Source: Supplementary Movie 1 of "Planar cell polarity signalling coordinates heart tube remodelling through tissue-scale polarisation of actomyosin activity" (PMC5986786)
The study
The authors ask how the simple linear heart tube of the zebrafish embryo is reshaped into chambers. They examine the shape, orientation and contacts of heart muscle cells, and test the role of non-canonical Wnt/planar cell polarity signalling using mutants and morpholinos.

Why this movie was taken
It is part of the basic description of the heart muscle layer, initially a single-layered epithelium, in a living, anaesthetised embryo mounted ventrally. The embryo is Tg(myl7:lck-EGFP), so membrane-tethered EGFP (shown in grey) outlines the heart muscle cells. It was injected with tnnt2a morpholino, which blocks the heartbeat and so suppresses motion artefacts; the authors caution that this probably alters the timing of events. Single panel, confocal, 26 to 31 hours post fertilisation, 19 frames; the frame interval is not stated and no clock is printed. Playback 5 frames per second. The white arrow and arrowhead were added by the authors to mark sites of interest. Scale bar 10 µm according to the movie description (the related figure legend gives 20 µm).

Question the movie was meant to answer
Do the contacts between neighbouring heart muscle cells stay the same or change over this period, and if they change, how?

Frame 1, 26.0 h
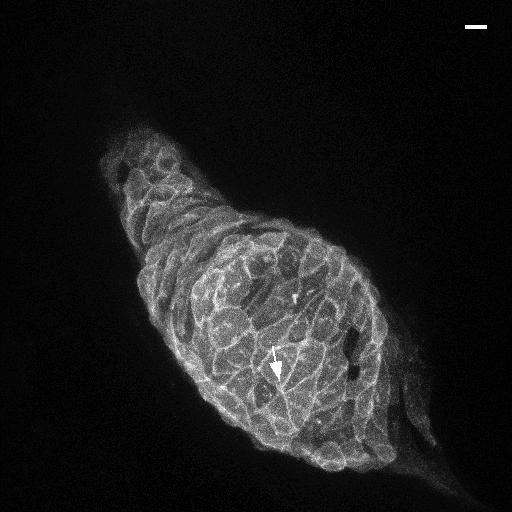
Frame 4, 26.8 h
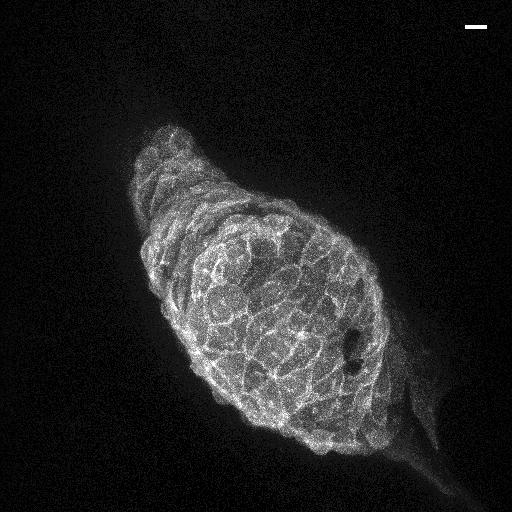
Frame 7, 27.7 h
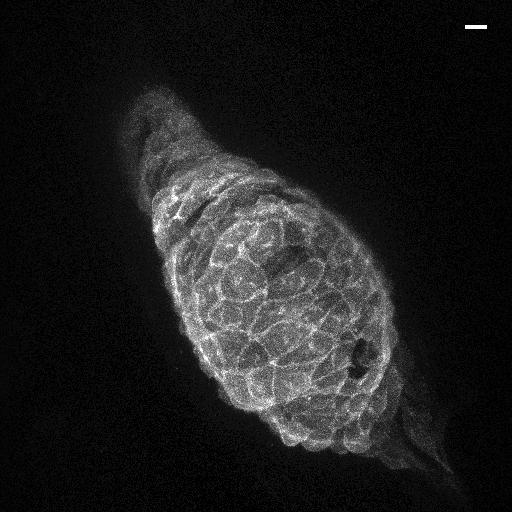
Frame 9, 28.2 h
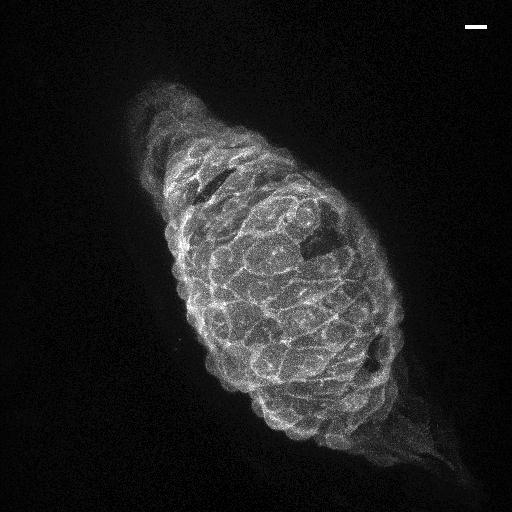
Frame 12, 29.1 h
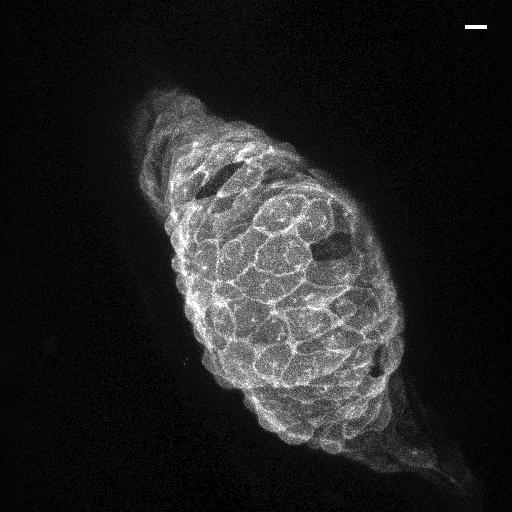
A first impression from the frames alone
A five-cell contact is held for about three hours, then resolves by growing a new edge, without a heartbeat. Seen: the narrow wedge tapers to a near-point until about 29.1 h. Its tip then blunts, and its two borders end at junctions about 4 µm apart by 30.2 h and roughly 7 µm apart by 30.7-31.0 h. Established: epithelial rosettes form and resolve during tissue remodelling, and troponin T loss stops the beat. Inference: a long stall followed by faster opening suggests a threshold or late trigger, such as an actomyosin change or maturing adhesion, rather than steady drift. Neither beating nor flow is needed for this one exchange. The dim cell takes part, so low reporter level does not stop a cell from joining the exchange. How the point formed is not shown, and identifying the arrow site with the arrowhead site rests on following cells across a rolling heart.

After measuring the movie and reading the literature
Five-cell heart junction opens without a heartbeat
In one zebrafish heart whose beat was blocked, the single marked spot where five muscle cells nearly meet slowly opens into a longer border; the authors already published this, and the film cannot settle whether it waits for hours before opening.

What the data do not show comes first. This is one site in one embryo, with no beating control, no z-stack and no myosin or cadherin signal. So the suggested threshold, the role of actomyosin and the effect of beating on timing are all untested. The hold itself is fragile: when the last frame is left out, a straight rise fits as well as a pause followed by opening, and for the normalised length it fits better. An automated tracker found no significant monotonic trend.

The event is nonetheless real. The five cells around the authors' arrow can be followed by eye through all 19 frames, helped by a dim cell with a bright streak, and the authors' colour maps in Fig. 1d mark the same five. Arrow and arrowhead are one site. The spacing between the two ends of the narrow cell's tip rises from about 2.9 µm (mean of frames 1-10) to 4.1 µm at 30.2 h and 5.9 µm at 31 h. The spacing trend is significant (rho 0.66, p=0.002), while one neighbouring border shows none (rho -0.03), so rolling of the heart is an unlikely main cause.

The starting state is not quite as described. The narrow cell's tip looks about 6 pixels blunt already at 26 h, wider than one membrane (3.75 pixels). Either a short edge existed from the start, or borders meeting at a sharp angle blur into one. Frame 12, at 29.1 h, reads longer still, against a near-point lasting to that time. Some fits do favour a late break: frames 1-10 are flat, and all-frame, normalised and automated nearest-tip fits prefer a hinge over a line. A late speed-up is therefore slightly more likely than not; a trigger is a guess.

That the dim cell takes part is seen, in this one case. That beating is not needed for this exchange follows from the morphant as the authors describe it; residual beating was not measured here.

The source paper reports the central event: a five-cell transition state at 26 hpf, resolved by 31 hpf with a new junction in a non-contractile heart. It warns that timing is probably skewed. Cell movement in other tnnt2a-suppressed hearts has since been tracked, with early morphogenesis called normal without a beat, and stalled multi-cell vertices are known, for 15-40 min in Drosophila. Only a possible hours-long hold is left as new, and this film cannot establish it. I score it as already published.

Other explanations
1. Gradual or smoothly accelerating growth without a stall (about 45%). For: without frame 19 a straight line does as well or better; on all raw lengths a quadratic is close to the hinge (14.5 vs 13.2). Against: flat frames 1-10; ratio, automated band and the series without frame 12 favour a hinge.
2. A short edge existed from the start and only lengthened, so there was never a true five-cell point within the film (about 40%, compatible with 1). For: tip about 6 px blunt in frames 1-3 against a 3.75 px membrane width. Against: the authors segment a shared boundary at 26 hpf, and borders meeting at a sharp angle can blur into a false blunt tip.
3. Tilt on a rolling heart makes the trend (about 15%). Against: L/R control border has no trend; only one control border was measured and true tilt needs the z-stack.
4. Different cells at arrow and arrowhead (about 3%). Against: 19-frame tracking and Fig. 1d.
5. Display change or splice (about 2%). Mean brightness varies 25-41, but membranes move continuously.

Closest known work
Nearest: PMC5986786 (source, opened): same cells, same movie, same conclusion; left over is only a time course and a possible late speed-up. PMC8354640 (opened): cardiomyocytes tracked about 28-38 hpf in tnnt2a-suppressed hearts, stating that early morphogenesis is normal without heartbeat; tissue-scale movement, no single rosette followed in the passages read. PMC11500814 (opened): theory of stalled higher-order vertices, citing Drosophila vertices lasting 15-40 min; other tissue and time scale. PMC13106787 (opened): later paper on zebrafish curvature that cites the source; no rosette holding time in the passages read.

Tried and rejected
Automated ridge separation: no significant monotonic trend, though its nearest-tip band is larger in frames 17-19 than 1-16 (p=0.012), a split chosen after seeing the data and coinciding with the drawn arrowhead. Foreshortening as cause of the plateau: not supported by one control border. Resolution floor as sole cause of the plateau: weakened, since membrane width (3.75 px) is below the roughly 6.5 px plateau. Different cells at the two marks: rejected by tracking. A sharp release time: not located on raw lengths, and lost when frame 19 is left out. Scale: if the bar were 20 µm all lengths double, with the same curve shape.

